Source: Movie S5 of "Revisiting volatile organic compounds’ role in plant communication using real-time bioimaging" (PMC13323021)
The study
The authors grow Arabidopsis in a Petri dish split by a porous divider. Plants on one side (Emitters) are eaten by insects; undamaged plants on the other side (Receivers) share only the air. They test what Receivers do, using Col-0 plants, which make no detectable green leaf volatiles.

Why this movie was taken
It is the armyworm (Mythimna separata) case in a set that also has diamondback moth and no-insect conditions. It shows a leaf of an undamaged Receiver expressing GCaMP3, a fluorescent sensor of cytosolic calcium, while wild-type Emitters are exposed to armyworm larvae (two per experiment). Insects and Emitters are out of view. Single panel, false colour; no colour key is given, but dark purple to yellow presumably means low to high signal. Five frames, no printed clock; the related figure shows 0, 30, 60 and 90 min, so the interval may be 30 min (not stated). The methods say the first cycle was recorded without insects. Scale bar: 5 mm in the movie caption but 1 mm in the related figure; unsure which.

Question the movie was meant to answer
Does calcium signal change in an undamaged leaf sharing air with armyworm-exposed plants, and if so when and where?

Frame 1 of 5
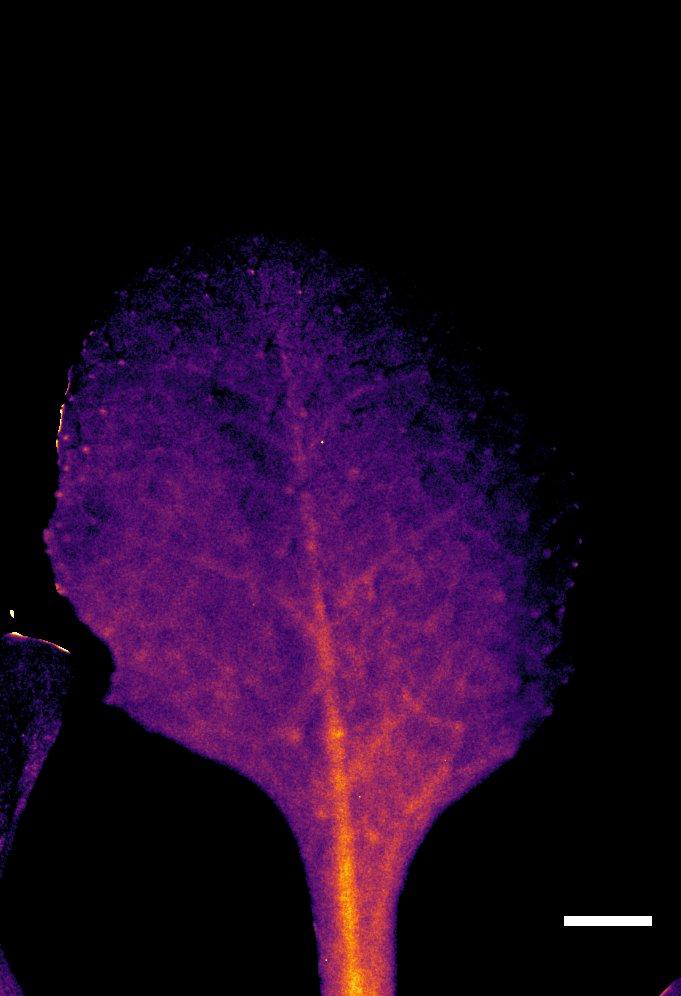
This is an intact Arabidopsis leaf whose cells normally hold cytosolic calcium very low: pumps drive it into the vacuole, the ER and the cell wall space, so opening channels lets it rush back in as a signal. GCaMP3 fluoresces more strongly when it binds that calcium. In other work, airborne green leaf volatiles entering through stomata raised calcium first in guard cells and then in mesophyll, while wounding sent calcium waves along veins through glutamate receptor-like channels. The Emitters here are Col-0, which makes no detectable green leaf volatiles, so the experiment asks whether anything else in the shared air can trigger this undamaged Receiver.

The leaf is probably at rest, since the methods describe a first cycle without insects. GCaMP3 signal is strongest in the petiole and lower midrib, fainter in the side veins and patchy across the blade, and weakest toward the tip and margins. One frame cannot show whether this gradient is a calcium difference: GCaMP3 reports by intensity alone, so more sensor, thicker tissue around the vein, or uneven focus and lighting would look similar. It therefore serves as the baseline. A response would be a rise above it, and where that rise begins, in the blade or along the veins, would hint at how the cue arrives.

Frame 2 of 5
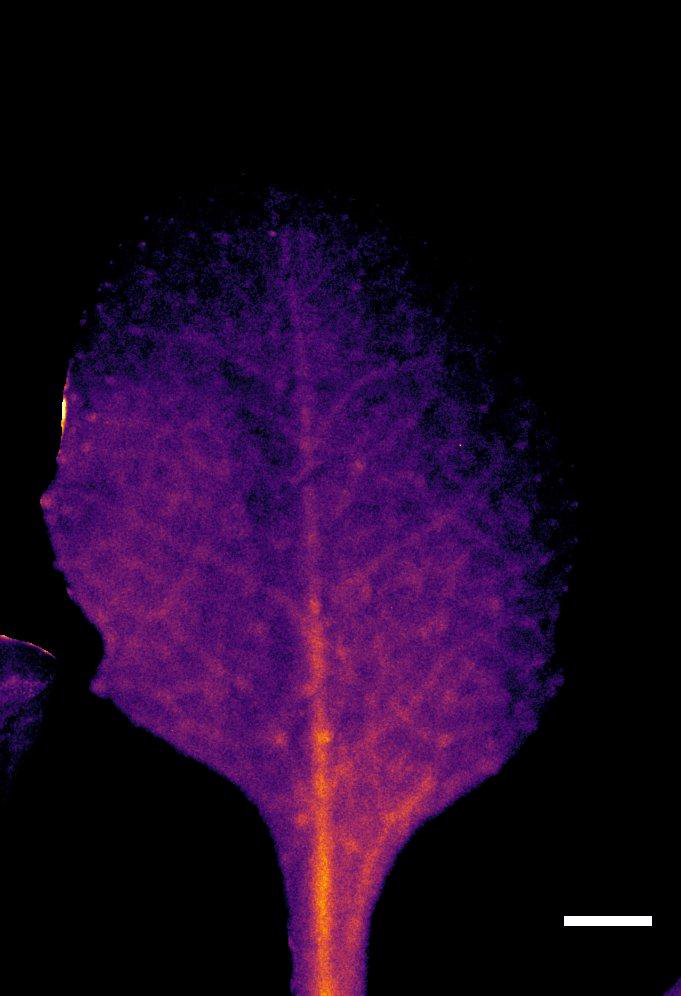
The Receiver shows no clear calcium response over this interval. No front has spread along the veins, and GCaMP3 signal sits slightly below baseline in the midrib, most of the blade and, by about 14%, the petiole. Only a strip of blade near one margin is about a tenth brighter, which a changed tilt could explain. A brief calcium pulse, lasting seconds to minutes in other work on wounding, could still have come and gone between frames. If the interval is about 30 min, this suggests that any airborne cue has not yet reached an effective dose, or that these cells do not sense it.

The leaf has moved, however. The blade looks about a tenth longer from lower midrib to tip but no wider, and the petiole has swung sideways. The lengthening is probably tilting or uncurling that exposes more of the tip, driven by uneven turgor or growth, since real expansion would hardly be that fast. Rosette leaves move daily without any insect [PMC11213255], so it need not be a response to the Emitters. The view also seems to have been reframed here, perhaps when the dish was handled to add insects, so part of the swing may not be the plant's own. Altered tilt and focus, or bleaching, could explain the slight dimming without any fall in calcium.

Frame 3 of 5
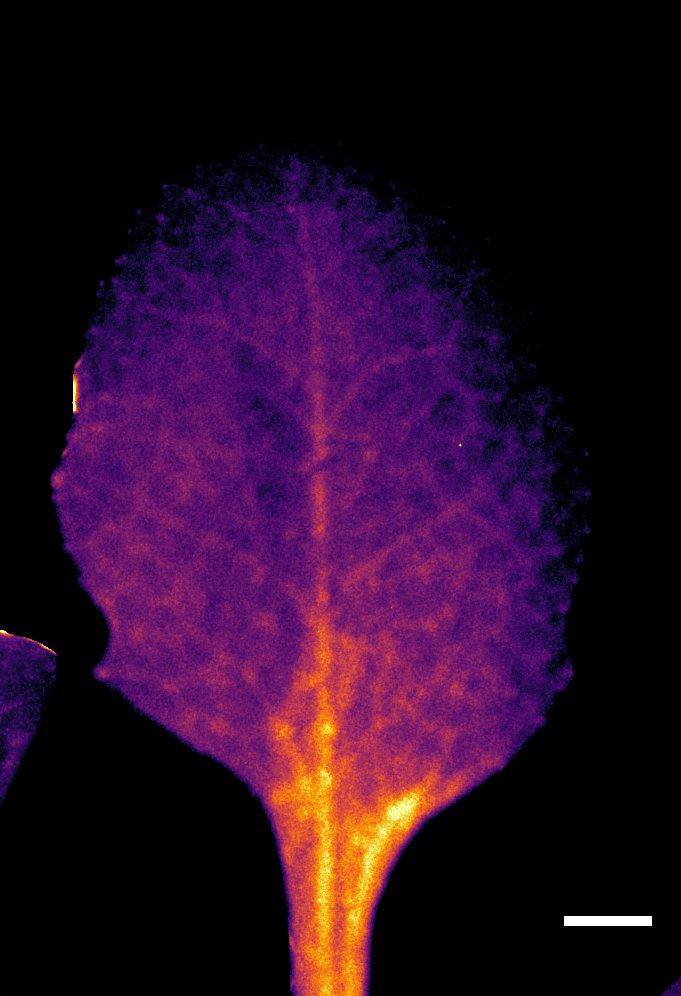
The Receiver now shows its first probable calcium rise, concentrated where the blade joins the petiole. GCaMP3 signal climbs along the petiole and lower midrib, peaks in a basal side vein on one flank, and about doubles in patches of tissue beside the midrib. A separate stretch of midrib in mid-blade also brightens, beyond a length of midrib that changes little. A far weaker rise, roughly a tenth to a sixth of the basal peak, covers the rest of the blade to the tip. Tilt or focus could produce that faint, even rise, but the base kept its outline, so they are unlikely to explain the patchy flare.

A volatile entering through stomata might be expected to raise calcium strongly across the exposed blade. This pattern instead suggests a signal arriving through the petiole's veins from elsewhere in the plant, or cells along the vein that are more sensitive. The isolated midrib stretch could be part of a pulse travelling along the vein or a second local source; with no intermediate frames, the direction of spread is unknown. Petiole strain looks a weaker explanation, since the petiole swung earlier without any rise and has barely shifted now. Without the no-insect comparison the rise cannot be assigned to armyworm-exposed Emitters.

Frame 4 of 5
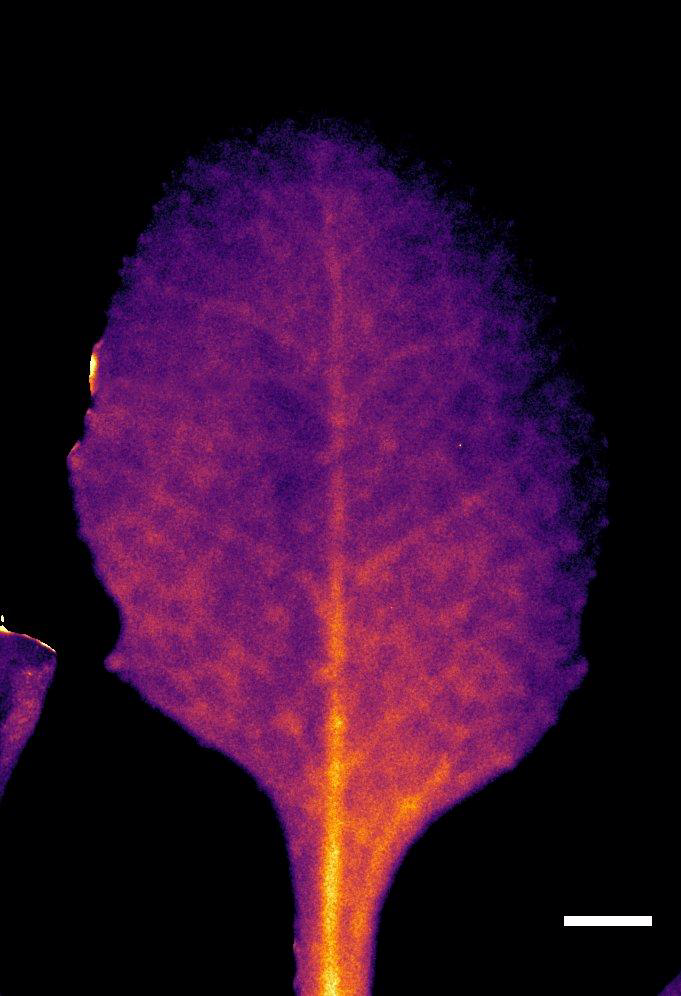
The basal calcium flare is subsiding while a weaker rise continues across the whole blade. GCaMP3 signal in the basal side vein and in the patches flanking the midrib has lost more than half of what it gained, so cells there have probably pumped calcium back into stores and the wall space. That reversal argues against sensor build-up as the cause of the earlier flare. The lower midrib stays high, while the mid-blade stretch of midrib stands out less from its surroundings. The blade gains a similar small amount from its lower part to its tip, which is still the dimmest region but now well above its earlier level.

Calcium release may have spread outward from the veins and toward the tip, or mesophyll may be responding later to a cue from the air; the sampling cannot separate these. So even a rise could also come from continued tilting and lost focus, because the blade keeps lengthening in view and its veins look more blurred. A general change in lighting or focus cannot explain the opposite changes at the base. The neighbouring leaf also brightens, which would fit either a shared cue or shared imaging conditions, and its own tilt is changing. The link to armyworms still needs the no-insect comparison.

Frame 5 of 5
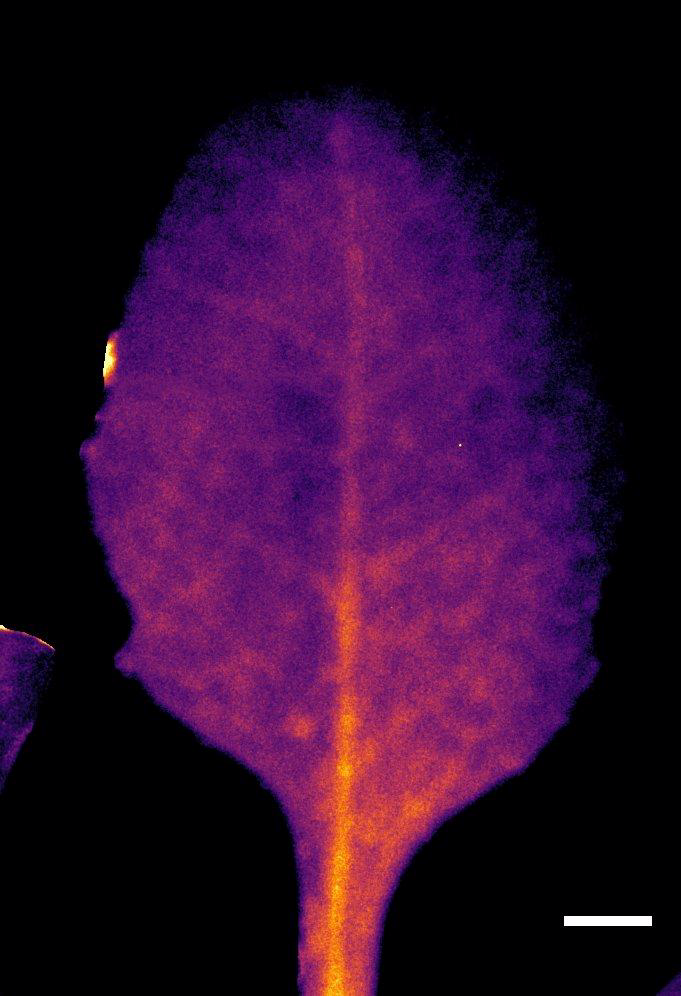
The Receiver's weak blade rise fades in the lower and middle blade but persists toward the tip, and no stronger calcium wave follows it. GCaMP3 signal falls by roughly a tenth in the tissue on both sides of the lower and middle blade, while the upper blade and tip hardly change. The midrib dims slightly but remains the strongest structure, and the basal side vein and patches drift a little further down. Calcium pumps and exchangers are probably returning the basal cells toward rest, though most of the blade is still brighter than before the flare. One flank of the petiole brightens by nearly a fifth, which could be local calcium entry or a changed viewing angle.

The lasting brightness at the tip could mean calcium stays raised there, but the tip is still extending into view, which offers a simpler reason. The neighbouring leaf dims, so lighting or focus could have raised and lowered both leaves together. The clearest event remains the patchy basal flare in frame 3. Overall, this leaf shows one local, reversible rise and a weak, uncertain blade-wide change. Linking either to the armyworm-exposed Emitters requires the no-insect comparison and replicates.

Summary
Leaf cells keep cytosolic calcium low by pumping it into the vacuole, ER and wall space; opening channels lets it rush back as a signal, which GCaMP3 reports as brighter fluorescence. Times below assume 30 min between frames, which is not confirmed. At the start (0 min), this undamaged Receiver was brightest in the petiole and lower midrib. That may reflect thicker tissue or more sensor rather than higher calcium. At about 30 min there was no clear rise. At about 60 min, signal climbed strongly at the blade base, in the petiole, a side vein on one flank and patches beside the midrib, and in a separate stretch of midrib in mid-blade, probably through calcium entry or release; the rest of the blade rose faintly. By about 90 min, the flare had lost more than half its gain while the faint rise continued across the whole blade to the tip. By about 120 min, that rise was fading in the lower and middle blade but not at the tip. The blade appeared progressively longer throughout, probably by tilting or uncurling.

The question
Partly. GCaMP3 signal does change in this undamaged leaf: a local, reversible rise at the blade base and part of the midrib in frame 3, more than half reversed by frame 4, and a weaker, less certain rise over the whole blade through frames 3 and 4, partly fading in frame 5. Frame 2 shows no clear response. The location is therefore clearer than the timing: the interval is unconfirmed, and pulses between frames would be missed. The movie does not show that armyworm-exposed Emitters caused either rise. Emitters and insects are out of view and this is one leaf. The blade change is nearly even from lower blade to tip, comes with tilting and blurring, and is paralleled by the neighbouring leaf, so imaging may contribute. In the authors' companion movie with diamondback moth, the petiole is also bright early, blade signal then rises toward the tip and later fades, but that leaf also lengthens and then shortens in view. In earlier work, air from crushed leaves lacking the green leaf volatile enzyme gave no calcium signal [PMC10582025], so a response to Col-0 Emitters would imply another cue. The no-insect condition and replicates must decide.

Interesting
1. The basal flare was patchy and brightest in one flanking vein, with a second bright stretch of midrib farther up. It could mean a signal travelling from the petiole, or locally sensitive cells. I am fairly confident of the rise, but not of its cause. Imaging every few seconds, using a ratiometric sensor, and comparing *glr3.3 glr3.6* mutants, which lack channels needed for wound-induced calcium waves, would test this.

2. The blade looked about a quarter longer by the end without clearly widening, which suggests leaf movement rather than growth. The movement began before the flare, and the petiole's main sideways swing came with no rise, so petiole strain is not an obvious trigger. In touched leaves, by contrast, calcium spreads from the tip toward the petiole and helps drive upward movement [PMC10511701]. Gently immobilising the petiole, with side-view imaging and no-insect controls, would test whether calcium and movement are linked here.

3. A small spot beside the lower midrib appears bright in every frame, including after the flare. It may be a trichome base, a cell cluster with more sensor, or a site of raised calcium; I am unsure which. Confocal imaging and a calcium-insensitive fluorescent reference would distinguish these.

